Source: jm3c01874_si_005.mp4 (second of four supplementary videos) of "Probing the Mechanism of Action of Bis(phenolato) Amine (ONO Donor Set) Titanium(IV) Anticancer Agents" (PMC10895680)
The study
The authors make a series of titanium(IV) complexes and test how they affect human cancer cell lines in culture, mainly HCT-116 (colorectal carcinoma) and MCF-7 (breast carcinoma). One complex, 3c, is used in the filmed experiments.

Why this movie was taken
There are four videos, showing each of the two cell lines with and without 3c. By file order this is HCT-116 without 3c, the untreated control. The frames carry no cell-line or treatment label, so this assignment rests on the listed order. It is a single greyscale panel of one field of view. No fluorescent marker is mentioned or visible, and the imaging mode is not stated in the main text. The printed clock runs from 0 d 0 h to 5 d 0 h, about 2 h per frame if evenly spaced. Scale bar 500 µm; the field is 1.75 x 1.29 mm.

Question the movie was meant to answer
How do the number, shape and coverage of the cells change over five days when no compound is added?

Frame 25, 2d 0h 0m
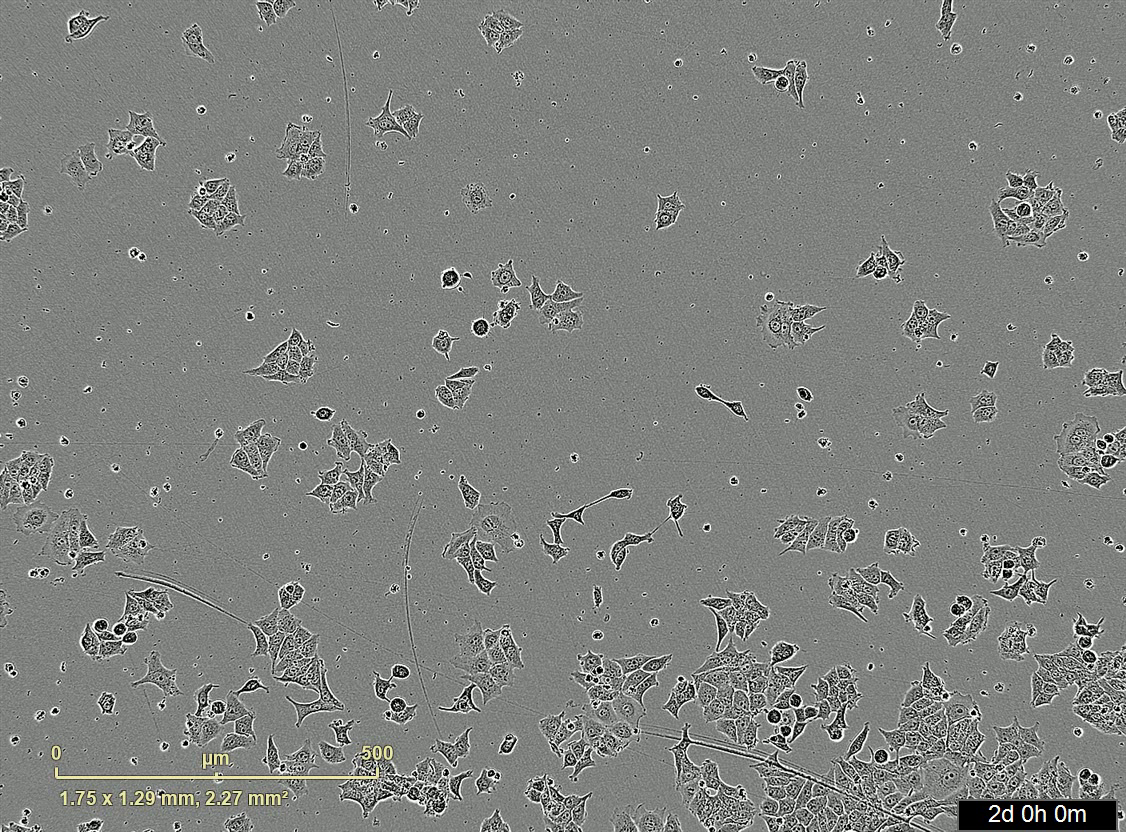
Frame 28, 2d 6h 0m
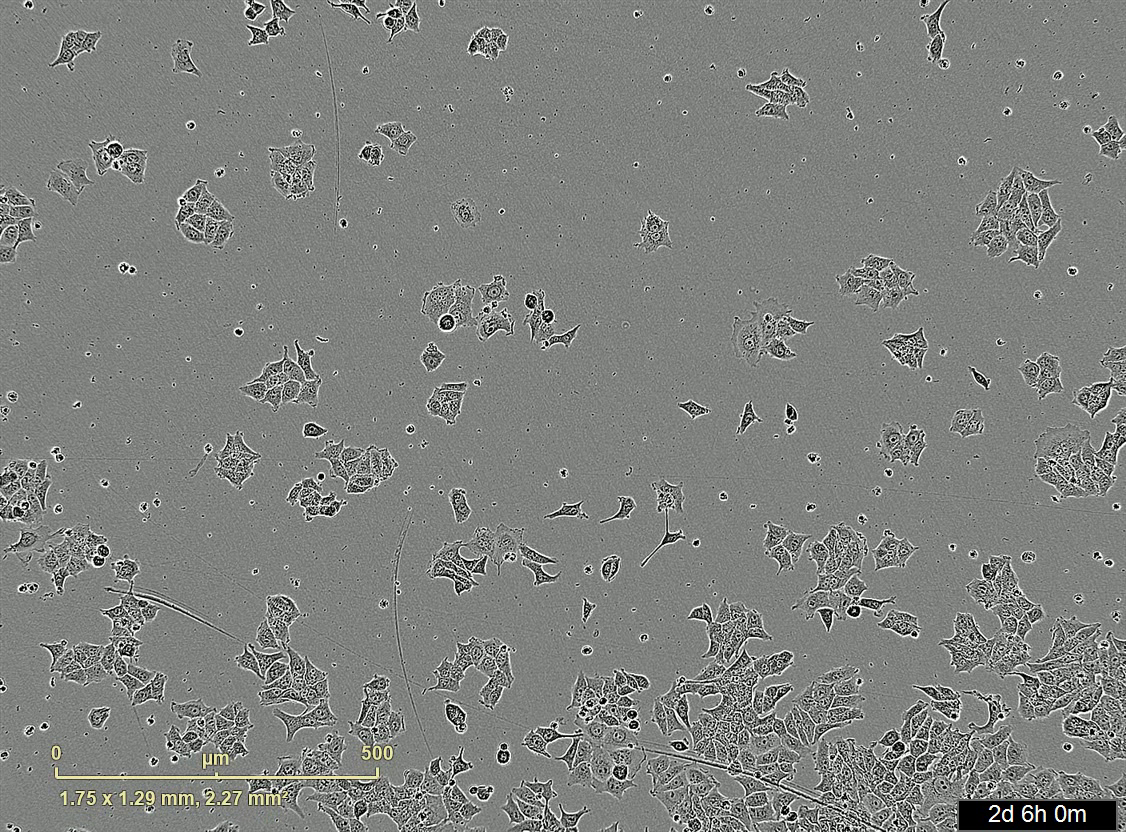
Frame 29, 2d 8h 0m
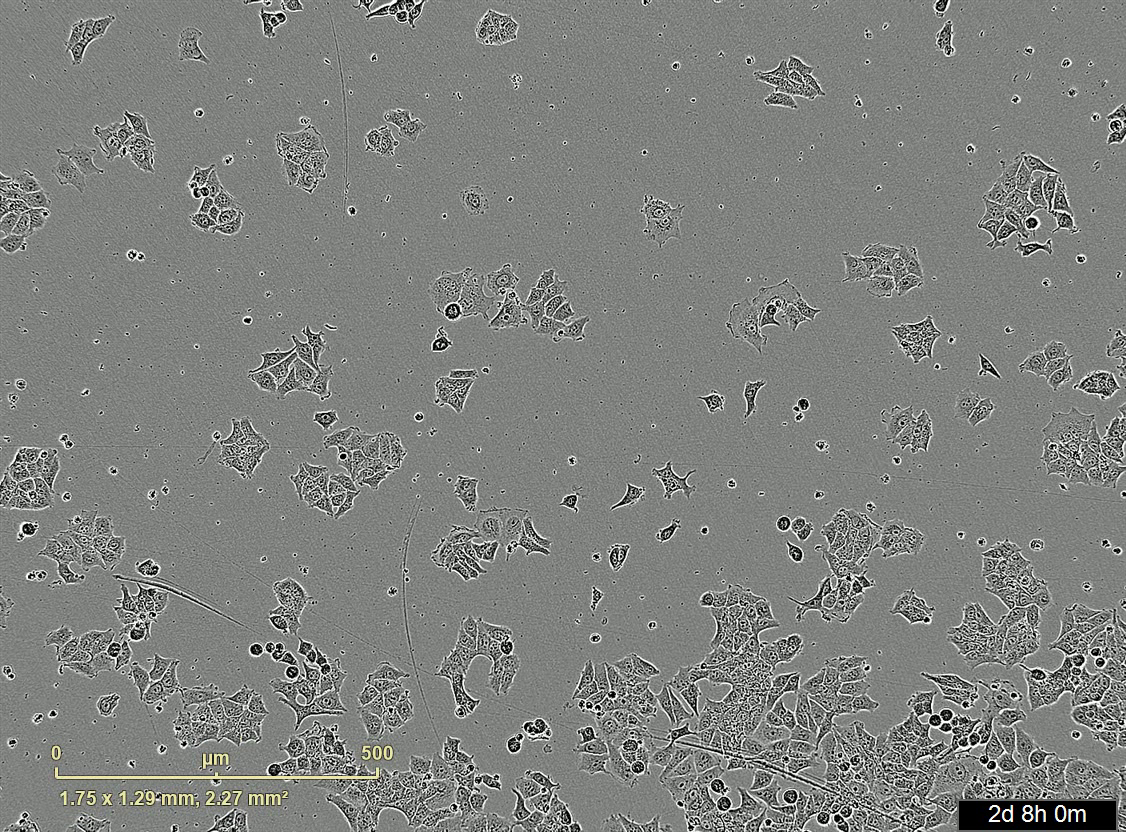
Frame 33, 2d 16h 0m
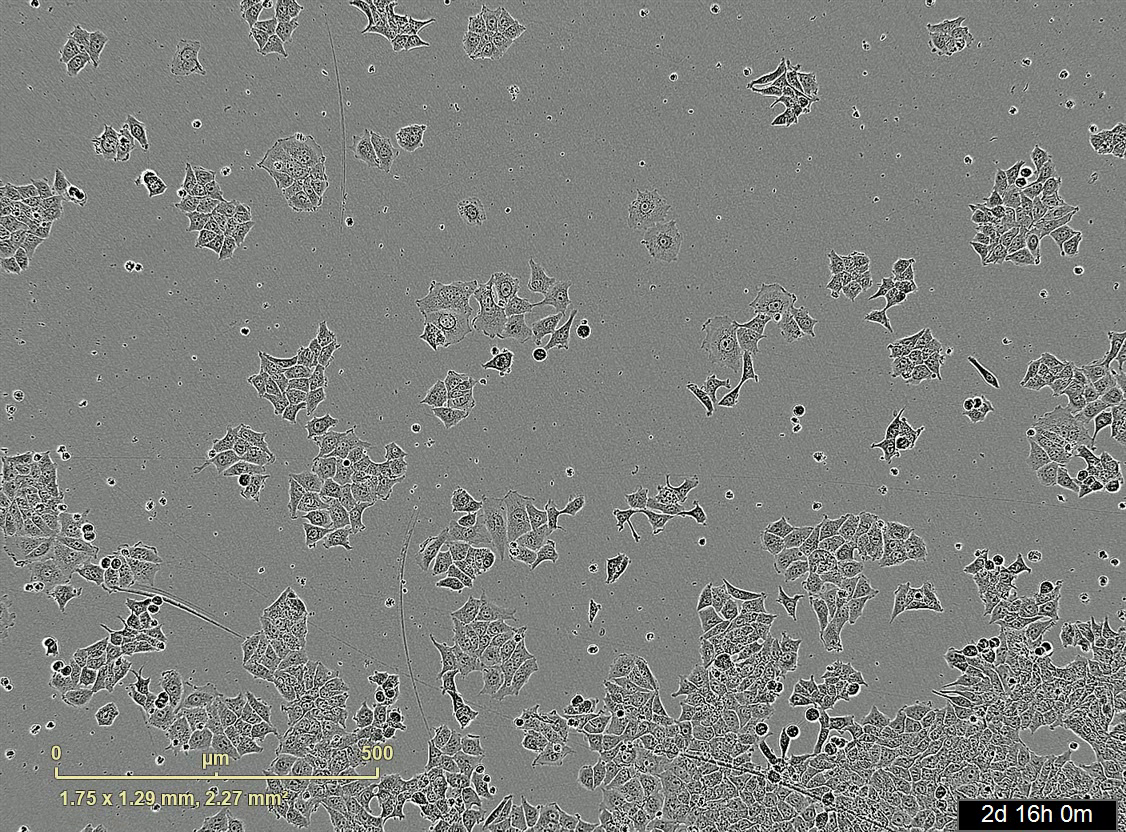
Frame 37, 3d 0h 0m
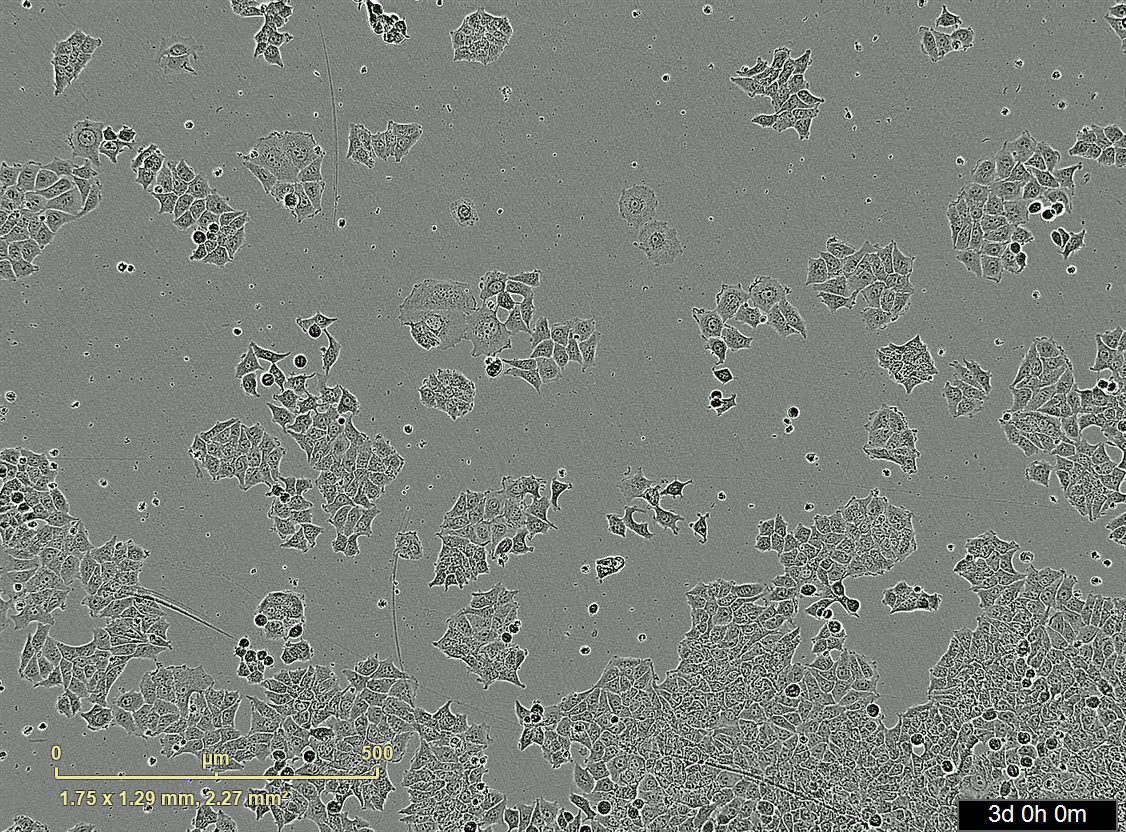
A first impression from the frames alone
Rounding and loosening recur about every 16 h in the same region. Seen: clusters of round, loosened cells appear in the lower-left region at 2d 0h, 2d 16h, 3d 8h, 4d 0h and 4d 16h, with mostly flat sheet between the later episodes. My notes treated these as separate waves. The spacing is close to the 14 h cycle of the one traced pair. Inference: a few founders may seed territories that stay in cycle phase for several generations, so the sheet behaves as a patchwork of clonal clocks that periodically open and reseal. Caveats: the episodes were picked by eye, the patches were not tracked as identical cells, and sampling is every 2 h. Weaker rounding also occurs at other times, for example in the dome at 3d 16h.

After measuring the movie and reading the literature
Neighbouring cancer cells divide in 16-hour waves
In one untreated culture, nearby cancer cells tend to round up and divide together about every 16 hours, with different patches on different schedules, and the local timing is still detectable after the patches have merged into a sheet.

Lineage labels, a mitotic marker and a second untreated culture do not exist here, so what follows is a timing pattern in one field; its cause is inferred.

Scattered cells grow into a sheet over five days. The first reader saw rounded cells return to the lower left about every 16 h. All five episodes match measured bursts, and there is a sixth, earlier one: about 36, 51, 64, 79, 95 and 111 h. Close views show doublets and plate-like figures, then flat cells in larger number, so most are probably divisions. The detector is imperfect: about 48 of 80 sampled detections are clearly round or paired.

To avoid choosing patches by eye, I asked whether a rounding cell predicts rounding nearby some hours later. It does, at 16 h (4.1-fold over distant pairs) and 32 h (2.7-fold), with a smaller rise near 46-48 h and troughs between. None of 1000 cluster-preserving time jitters matched the 16 or 32 h contrast, and the effect is gone beyond about 190 um. In unselected tiles, 45 of 49 lean the same way, though only 15 are significant alone. Leaving out the lower left changes nothing. Distant cells do not share the rhythm, and the adjacent dome stays 6-9 h out of step in six of six rounds, so a culture-wide disturbance is not the main cause.

Common descent is the likeliest source. Colonies here arise from few founders by eye, HCT116 sisters and cousins have similar cycle times, and isolated stromal clones divide in synchronous steps. The reader's "patchwork of clonal clocks" is thus supported as a local patchwork of timing; "clonal" is untested, and "open and reseal" is probably retraction around dividing cells, not measured.

Near-neighbour synchrony did not fall over time and its reach grew. Simulated clones with an assumed 15% spread of cycle times lost most of theirs, while tight timing or weak coupling fitted better. But a 10% spread with better assumed detection also gave strong late synchrony, and early false detections could mask a decline. The unmerged timing of lower left and dome speaks against strong locking, in one pair of patches. I keep this as a lead only.

The parts of the source examined do not report the rhythm. The file listed as the MCF-7 control is this same movie, so the cell line is uncertain; both treated cultures stop growing. The result is a measured new case of known kin synchrony.

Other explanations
1. Culture-wide disturbance: far pairs show no 16 h peak and the dome is out of step in 6 of 6 rounds; only the weak global autocorrelation (0.22) speaks for it. 0.02.
2. Selection by eye or detector noise: whole-field result beats 1000 of 1000 nulls, and 45 of 49 unselected tiles are positive. Against me: about 32 of 80 sampled detections are not clearly round, and 34 of 49 tiles are not significant singly. 0.02 for the whole effect.
3. Death or detachment: doublets, plates, re-flattening and growth speak against it; no marker. 0.03 as main cause.
4. Coupling between neighbours: for, no decline in near contrast and weak coupling fits the simulation. Against, touching lower left and dome do not converge (1 pair of patches tested). 0.1 as main cause, 0.2 as contributor. Not separable from descent here.
5. Local conditions (crowding, scratch): the effect appears in both halves each way; not tested directly. 0.05.

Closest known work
Nearest: PMC13473582 (opened): 32 isolated human bone marrow stromal clones to generation seven, stepwise growth from synchronous divisions in early generations, more synchronous than an uncorrelated branching model; contact judged unlikely. Same kind of effect. Left as new: an unlabelled carcinoma culture in which colonies merge, with the distance scale and out-of-step patches measured.
PMC6299096 (opened): HCT116 cycle times correlate 0.73 (sisters), 0.34 (cousins), -0.03 (mother-daughter); unrelated neighbours do not share fate after cisplatin. Supplies the mechanism; no patchwork in the passages read.
PMC7018508 (opened): neuroblastoma lineage trees, correlations to second cousins, no spatial inhomogeneity of cycle length.
PMC9822260 (abstract only): inherited hidden factors in interdivision times. The literature search was limited to 8 queries.

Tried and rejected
Global rhythm: weak, 0.22. Strict round-cell filter: missed evident cells, so relaxed at the cost of precision. Treated movies as control: no clear 16 h peak, few late events. si_007 as replicate: duplicate. Simulations: first without cousin correlations gave too little synchrony; second cannot separate tight timing, detection settings and coupling. Single-tile significance: only 15 of 49. Convergence of lower left and dome: none. My earlier remark that 16 h favours HCT-116 is withdrawn.

